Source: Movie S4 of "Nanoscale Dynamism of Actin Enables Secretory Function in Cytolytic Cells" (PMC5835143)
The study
The authors use live super-resolution microscopy to study filamentous actin at the immune synapse, the contact face through which natural killer (NK) cells release lytic granules.

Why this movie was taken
It shows the image-analysis outputs from one TIRF-SIM recording of an untreated human NK92 cell expressing LifeAct-mEmerald (labels F-actin) on glass coated with anti-CD18 and anti-NKp30. All panels show the same field. Top row, left to right: original images; signal segmented as actin mesh; signal left inside the gaps ("clearances"); fibres reconstructed by orientation filter transform. Bottom row: binary mesh (white mesh, black clearances); clearances coloured by area (0.01 to >3 µm², log scale); area penetrable by granules of 200-800 nm diameter, coloured by diameter; colour keys, clock and scale bar. Granules themselves are not labelled. The clock runs 0-95 s; the paper gives 5 s between images. Scale bar 3 µm. Time since activation is unclear: the caption says "spreading", the related figure says at least 20 min.

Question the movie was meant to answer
How do the actin fibres and the clearances between them behave over this period, if they change at all?

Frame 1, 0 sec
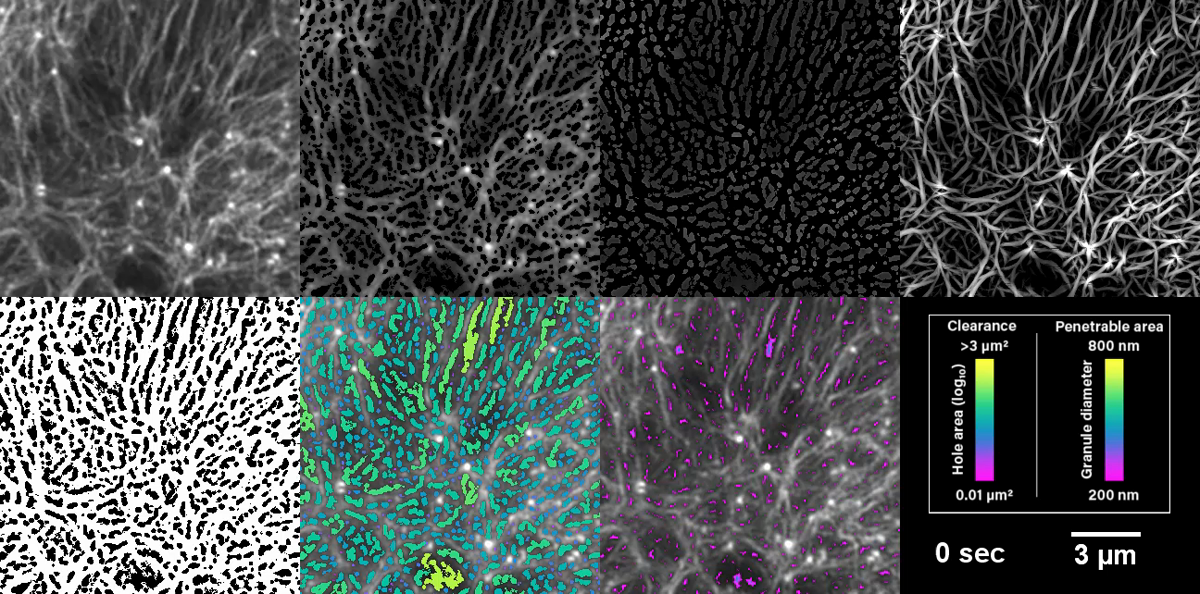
An NK cell kills by pressing its membrane against a target and releasing lytic granules through the contact face. There, integrin LFA-1 (CD18 is its β2 chain) provides adhesion and NKp30 provides activation; antibodies to both stand in for the target here. Receptor signalling is known to drive Arp2/3-dependent actin branching, and myosin II can pull on the resulting network. Granules arrive on microtubules and must cross this cortical actin to reach the membrane, so its gaps matter. The recording asks whether those gaps are fixed or are continually remade as filaments assemble, slide and disassemble.

The cell already has a continuous cortical network at the synapse, with two arrangements. In one region, long, roughly parallel fibres leave elongated slits between them; elsewhere, fibres cross and converge into a mesh with small, rounded gaps. Bright LifeAct puncta, many at fibre junctions, are probably dense actin foci, perhaps Arp2/3-nucleated. Most clearances are well below 1 µm², and the penetrable area is scattered in tiny patches near the 200 nm limit, so the mesh would exclude larger granules almost everywhere. The main exceptions are a few slits and one rounded, actin-poor clearing rimmed by fibres. LifeAct still gives faint signal within many gaps, so they may not be actin-free. One frame cannot show turnover.

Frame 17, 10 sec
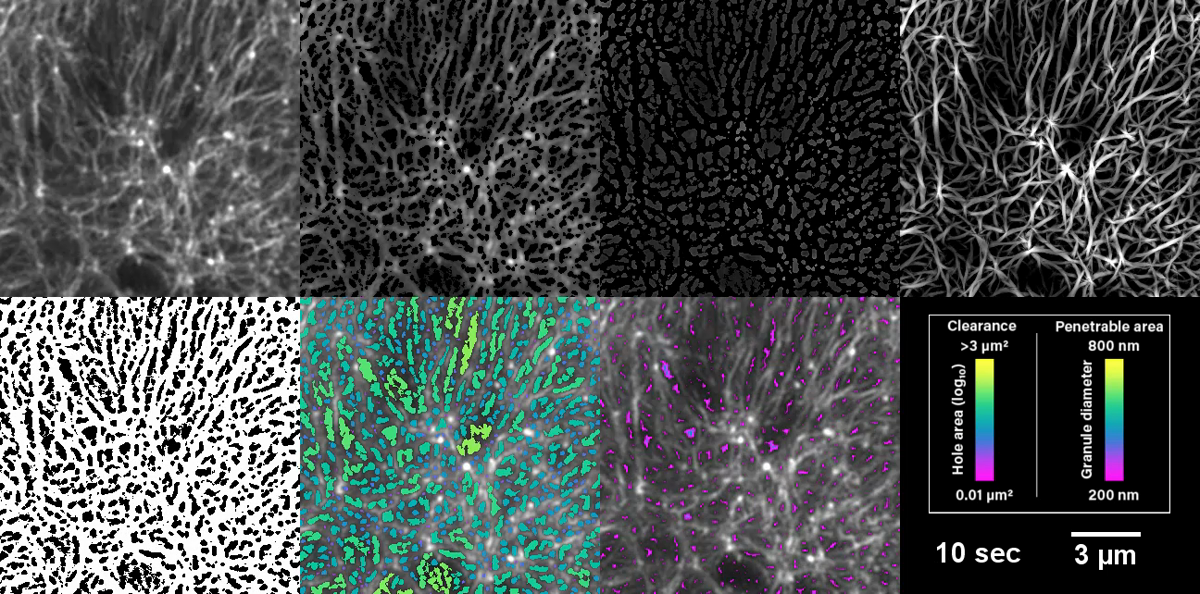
The cortical network is being remodelled within seconds, while its overall architecture holds. Over 10 s the parallel fibres and crossed mesh keep their territories, and the central junction focus stays in place, so some nodes outlast the gaps around them. Its attached fibres do not: at 5 s they merge with fibres from the right into a thick bundle running down to a second bright focus, and by 10 s that bundle has thinned and the second focus has faded, so actin there has probably disassembled or spread out. Additional LifeAct puncta appear in the cluster beside the node, from new assembly or gathering of existing actin.

The widest slit between parallel fibres first lengthens, then narrows and breaks into thinner penetrable strips, while wider passages open beside the fibres on the other flank and next to the node. Small shifts of filaments that bend, slide, assemble or are severed would suffice. The rounded clearing loses most of its penetrable patch although LifeAct inside it is unchanged, so thresholding of weak signal is likelier there than real closure. Access for a granule seems to relocate, with most gaps near the 200 nm limit.

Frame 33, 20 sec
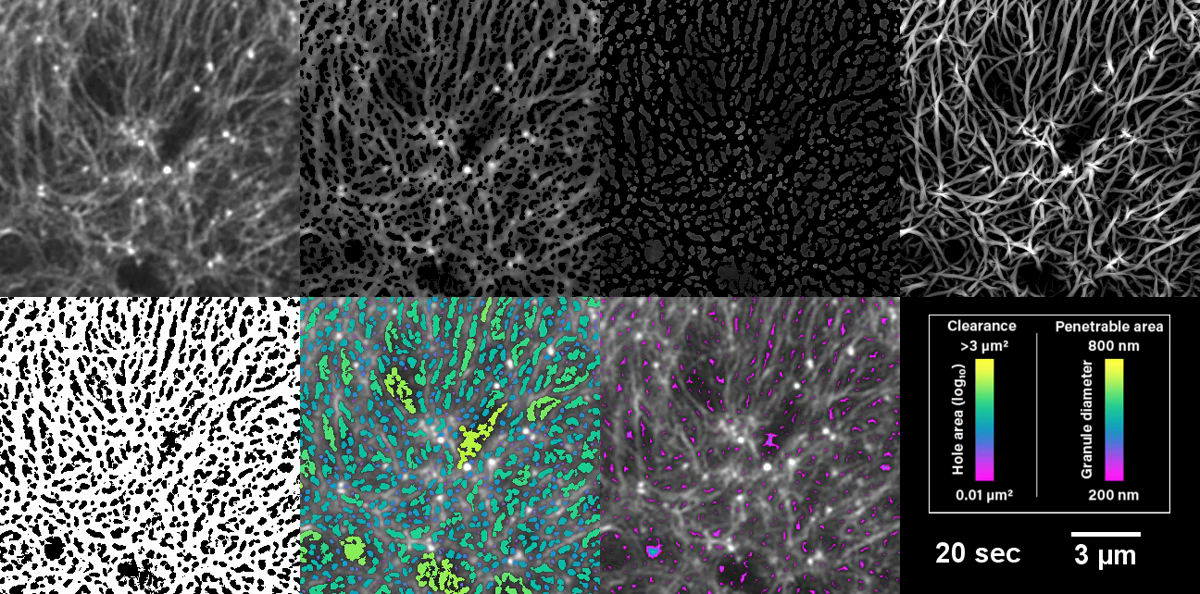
The synapse is opening some passages while closing others, so the gaps turn over faster than the network that frames them. Both flank passages that opened earlier lose their wide openings, and the slit between parallel fibres stays narrow and divided. Beside the central node, which again holds its place, actin is really thinning: LifeAct falls and the dark area grows from about 0.7 to 1.2 µm² between 10 and 20 s, and by 20 s the clearing extends along neighbouring fibres as an actin-poor cleft.

A second opening is mapped in the lower mesh, on its left side, where a dim area crossed by filaments becomes a discrete rounded clearing between 15 and 20 s. Its centre would admit a granule of about 500 nm. Yet mean LifeAct there hardly changes from 15 s, so crossing filaments may have given way to an even, dim haze, or a small threshold shift may have joined gaps that were already thin; an organelle displacing filaments cannot be tested, as granules are unlabelled. The older rounded clearing stays equally dark while its penetrable patch returns and then shrinks, which favours thresholding there too.

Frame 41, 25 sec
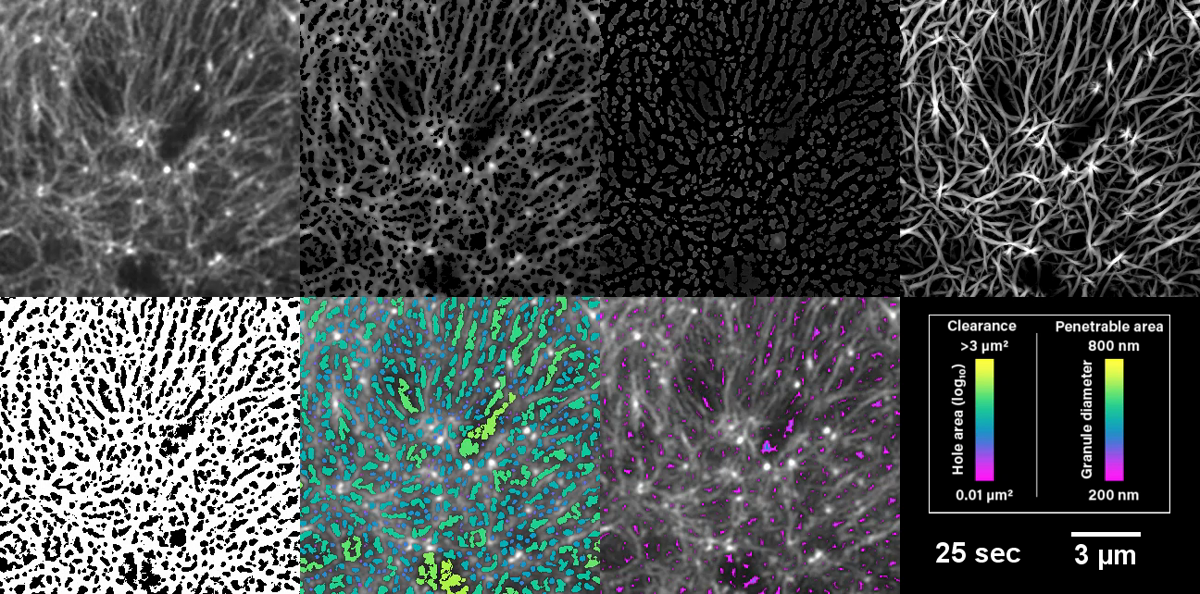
The gap beside the central node is proving to be one of the more durable passages, while openings elsewhere come and go. The node again holds its place, and the actin-poor cleft next to it is segmented as a gap for the fourth successive image. It is still losing actin, its dark area now about 1.5 µm², and it admits granules at more points along its length, mostly near 200 nm but just over 400 nm close to the node. A stable node whose attached fibres diverge would naturally keep such a gap open, although reduced filament assembly there is equally possible.

The rounded opening in the lower mesh no longer admits a 200 nm granule, yet its area remains dim and bordered by fibres, so little actin has refilled it; faint filaments or thresholding could account for both its appearance and its loss. The older clearing likewise stays dark as its penetrable patches return. The parallel fibres keep their orientation as the slits between them are repartitioned.

On the far-left flank, by contrast, actin is building up: LifeAct rises by about a tenth in 5 s and a focus there brightens sharply, consistent with local assembly or gathering.

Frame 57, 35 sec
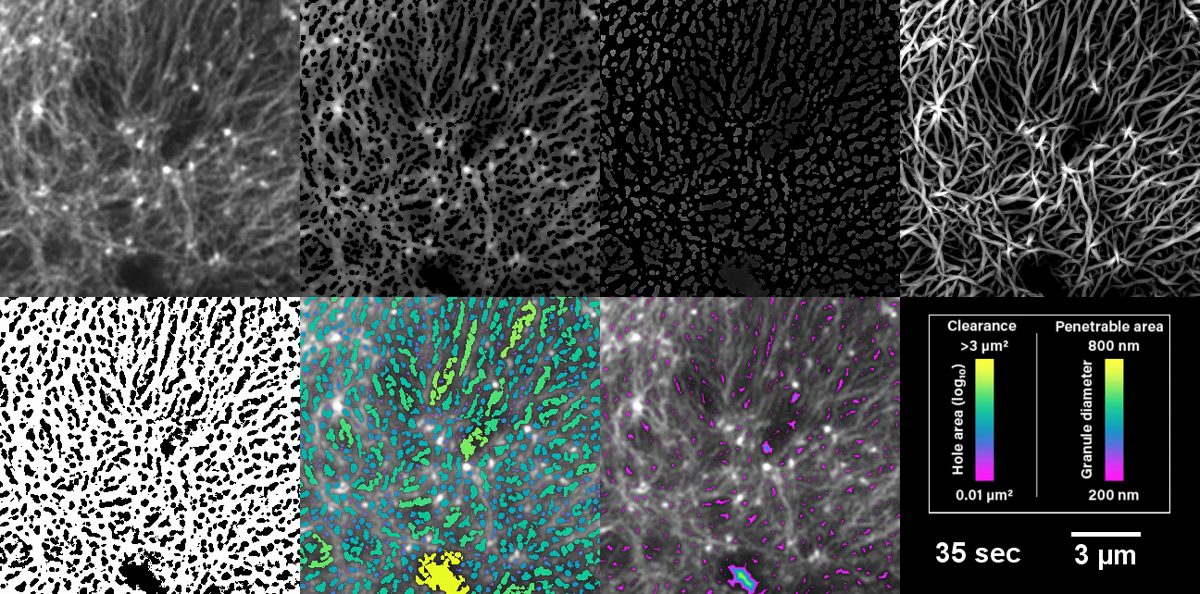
The synapse is clearing actin from one sizeable patch while adding it elsewhere. The older rounded clearing, split by faint signal at 25 s, becomes one continuous opening by 30 s and grows by 35 s. LifeAct inside it falls by about a sixth, its dark area grows from about 2.2 to 2.9 µm² and fibres vanish from the reconstruction, so actin really has left. The mapped gap reaches the >3 µm² end of the scale, and its centre would admit a granule of about 600 nm at 30 s and 700 nm at 35 s. Crossing filaments were probably severed, disassembled or pulled to the rim; local membrane lifting out of the TIRF field could look similar.

The small opening on the left of the lower mesh disappears as LifeAct rises there. Separately, a thick strand becomes distinct between the central node and the lower mesh by 35 s, suggesting assembly or bundling from that node. The cleft beside the node stays dark but its mapped gap shortens.

The far-left flank gains the most: its LifeAct is about a quarter above the 20 s level and the focus there has become one of the brightest, with fibres converging on it, as actin polymerises or gathers.

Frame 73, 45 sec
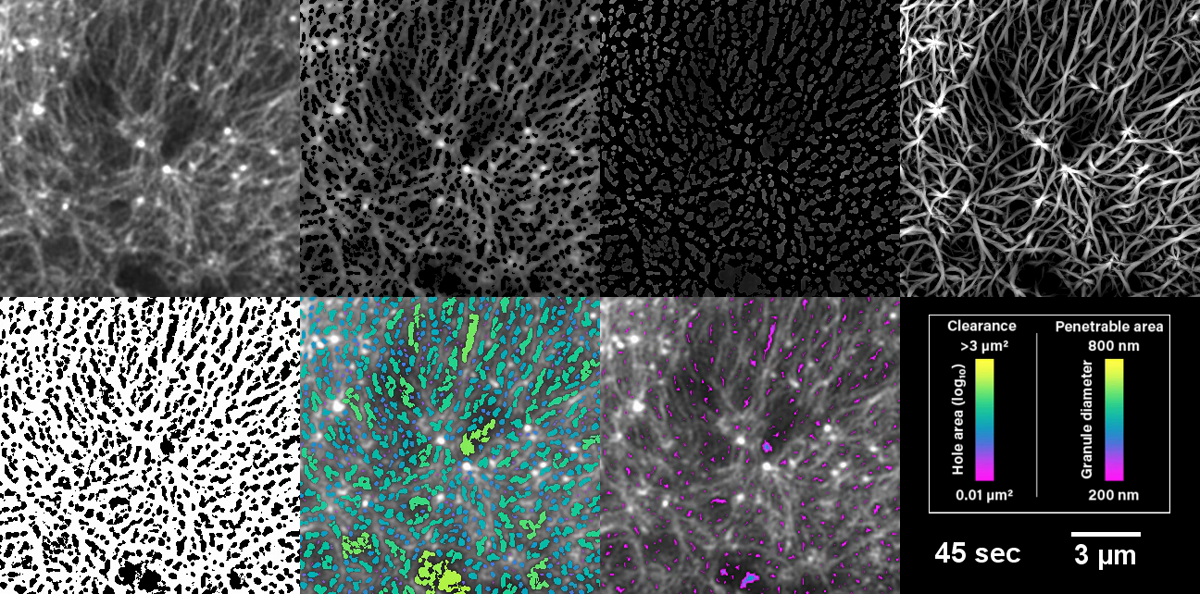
The synapse keeps its nodes while rearranging the fibres attached to them. The central node again holds its place, but the thick bundle leading from it splays by 40 s into several finer fibres, still fanned out at 45 s. Loss of crosslinking, filaments sliding apart or new growth from the node could each do this. Several smaller foci fade, including one beyond the cleft and a pair in the lower mesh, so actin probably disassembles or disperses there; foci differ in lifetime.

The large clearing abruptly loses most of its penetrable area by 40 s, then partly recovers, admitting perhaps 450-500 nm at its centre. LifeAct inside it rises only slightly and no substantial fibre spans it in the reconstruction. The patch that lost its actin by 35 s therefore stays actin-poor, and a few sparse filaments, or weak signal crossing the threshold, are enough to divide it for a granule. The cleft beside the central node narrows and widens again, to about 400 nm at its centre, while one slit between parallel fibres regains a longer penetrable strip.

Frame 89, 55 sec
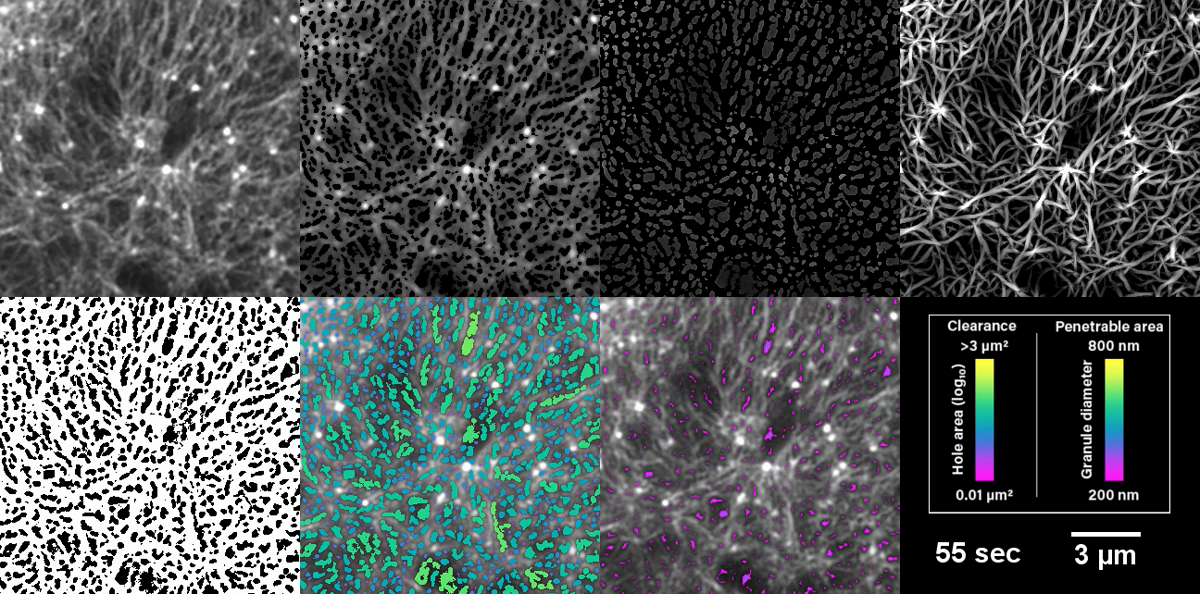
The network is gathering filaments into bundles around its stable node, reversing part of the splaying seen by 45 s. The central node again stays put. By 55 s, one strand running from it into the lower mesh is straighter and more distinct, with a long, narrow clearance opening beside it, and fibres toward a focus on the left form a clearer track. Crosslinking, myosin II tension or growth from the node could each do this; drawing filaments together would naturally widen the gap alongside.

Smaller foci turn over faster. One in the lower mesh brightens by 50 s, then weakens slightly, and new puncta appear among the parallel fibres, probably local assembly or gathering of actin. Above the second central focus, which stays bright, a lacework of actin fills in.

Penetrable area in the large clearing shrinks, then partly returns, although the clearing stays dark. The cleft's mask becomes speckled at 55 s while LifeAct inside it rises by about a tenth, so a few filaments may have entered, helped by thresholding, without refilling it.

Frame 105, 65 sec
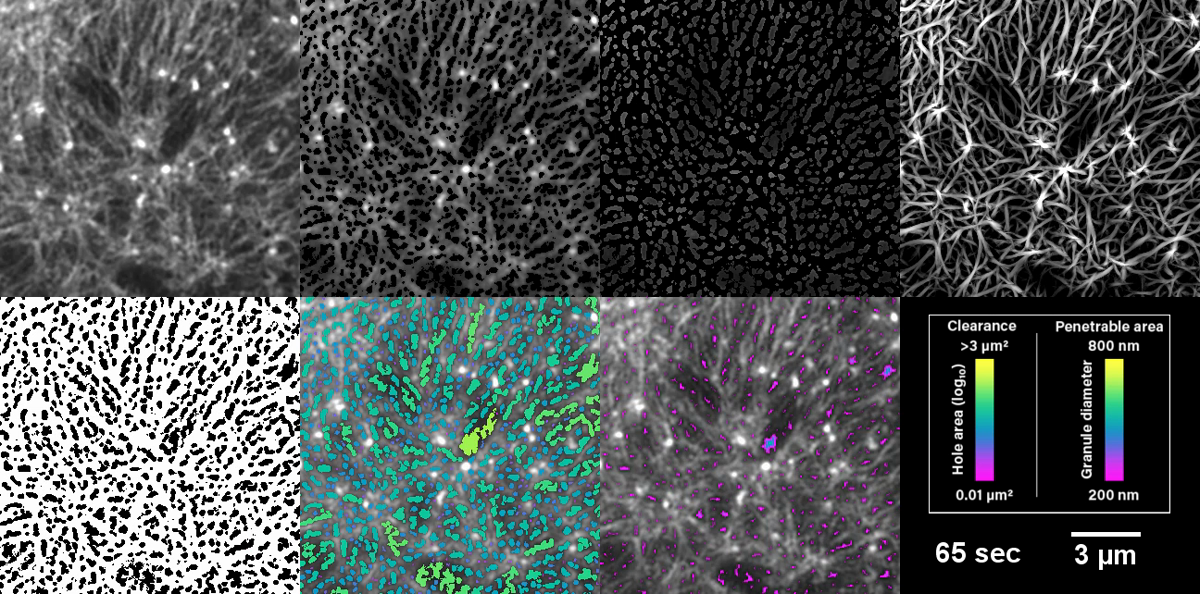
The synapse is dismantling a recently gathered bundle while keeping the node it came from. By 60 s the strand running from the central node into the lower mesh loses its distinct outline and the long clearance beside it breaks up, so the bundling described at 55 s was short-lived. The track toward the left-hand focus also weakens. Fibres instead converge on a small aster farther down in the lower mesh, which is looser by 65 s. Loss of crosslinking, filament turnover or sliding toward a new contractile point could produce this exchange. On the far-left flank the main focus holds its brightness while actin around it increases, so it stands out less.

The cleft beside the node becomes the main passage, its speckled mask at 60 s merging by 65 s into an opening that would admit a granule of nearly 500 nm. LifeAct in it does not fall, so loss of a few filaments or a small threshold shift would suffice. A passage of about 400 nm opens on the right flank, where LifeAct does fall, while one in the right-hand mesh lasts only for the 60 s image. The large clearing nearly loses its penetrable area at 60 s and regains some by 65 s; it is slowly taking up faint actin, though far from refilled.

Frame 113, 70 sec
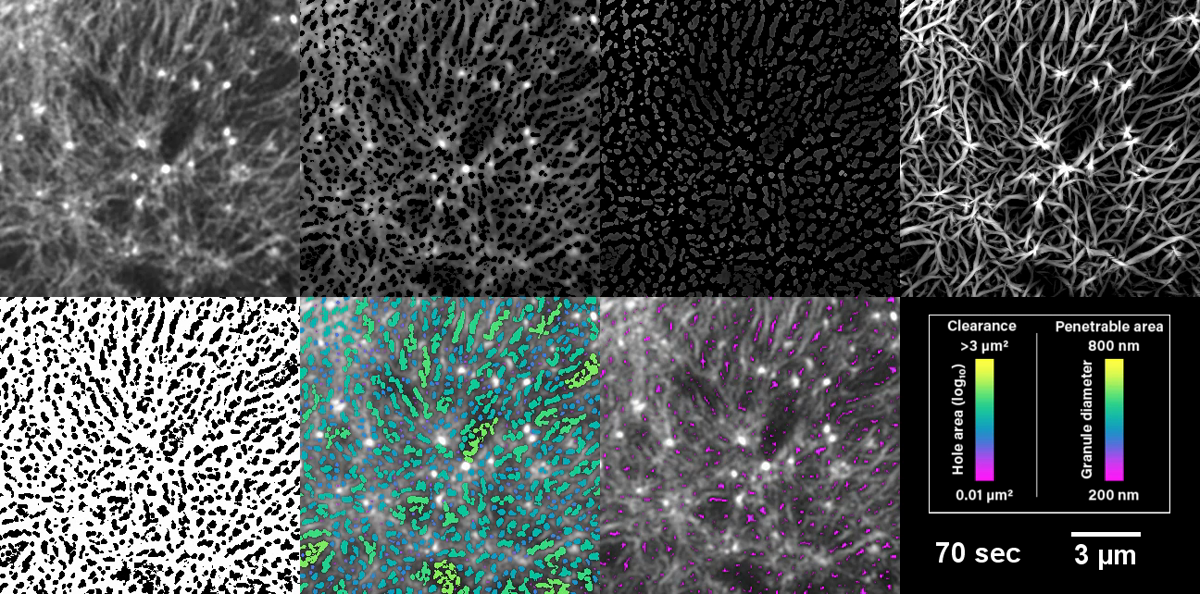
The synapse again keeps its main node while the mapped passage beside it loses usable width. In this single 5 s step, the node stays put and the adjoining cleft breaks from a nearly 500 nm opening into speckles that admit little or nothing at 200 nm. LifeAct in the cleft is, if anything, lower, with no substantial fibre across it in the reconstruction, so sparse filaments or a small threshold shift explain the loss, not refilling. The right-flank passage likewise loses most of its penetrable patch although actin there thins further, leaving almost all access near the 200 nm limit.

In the lower mesh, the fibres are visibly rearranged. A strand running from the small aster toward the right becomes more distinct, and a focus above the large clearing brightens. Filaments there have probably been bundled, or extended by new assembly; myosin II pulling could align them too, but is not labelled. To the right of the node, a pair of foci loosens into a small ring, as if their actin were dispersing outward.

The large clearing stays dark, but its dark area contracts to about 1.9 µm² and its outline is less rounded as faint actin extends into it. Passages therefore still change faster than the actin-poor areas containing them.

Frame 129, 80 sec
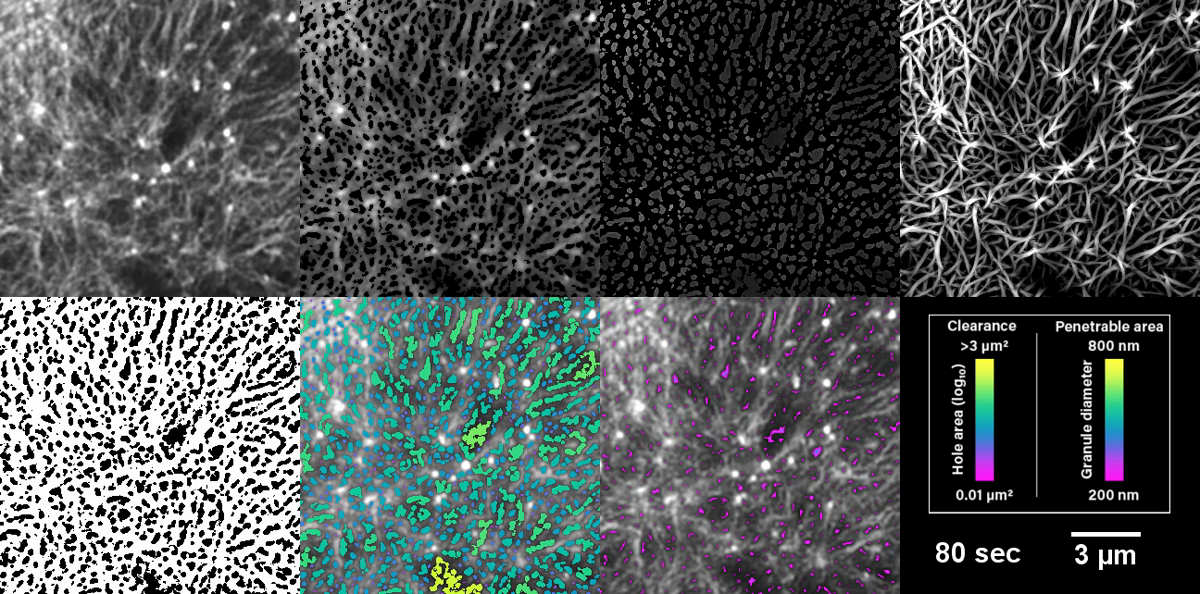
The synapse remaps the passage beside its main node while actin keeps accumulating on the opposite flank. The node again stays put. Next to it, the speckled cleft merges into a compact clearance by 75 s and holds at 80 s, though its penetrable area is at most about 300 nm wide. Since the cleft never refilled, removal of a few sparse filaments would be enough, as would a small threshold shift.

On the far left, LifeAct rises by about a tenth across the whole flank within 10 s. Fibres converge more clearly on the bright focus there, and the mesh around it is short and crossed, consistent with continued assembly or gathering. The long slits between nearby parallel fibres break into shorter gaps, a few of them penetrable. The right-flank passage reopens only for the 75 s image, although that patch stays equally dark before and after.

In the lower mesh, fibres radiate more clearly from the small aster, but its strand toward the right shortens, so that bundle was brief. The large clearing begins to lose actin: its dark area grows and its mapped gaps join into one, yet little of it is penetrable, showing that a large gap can still be obstructed by thin actin.

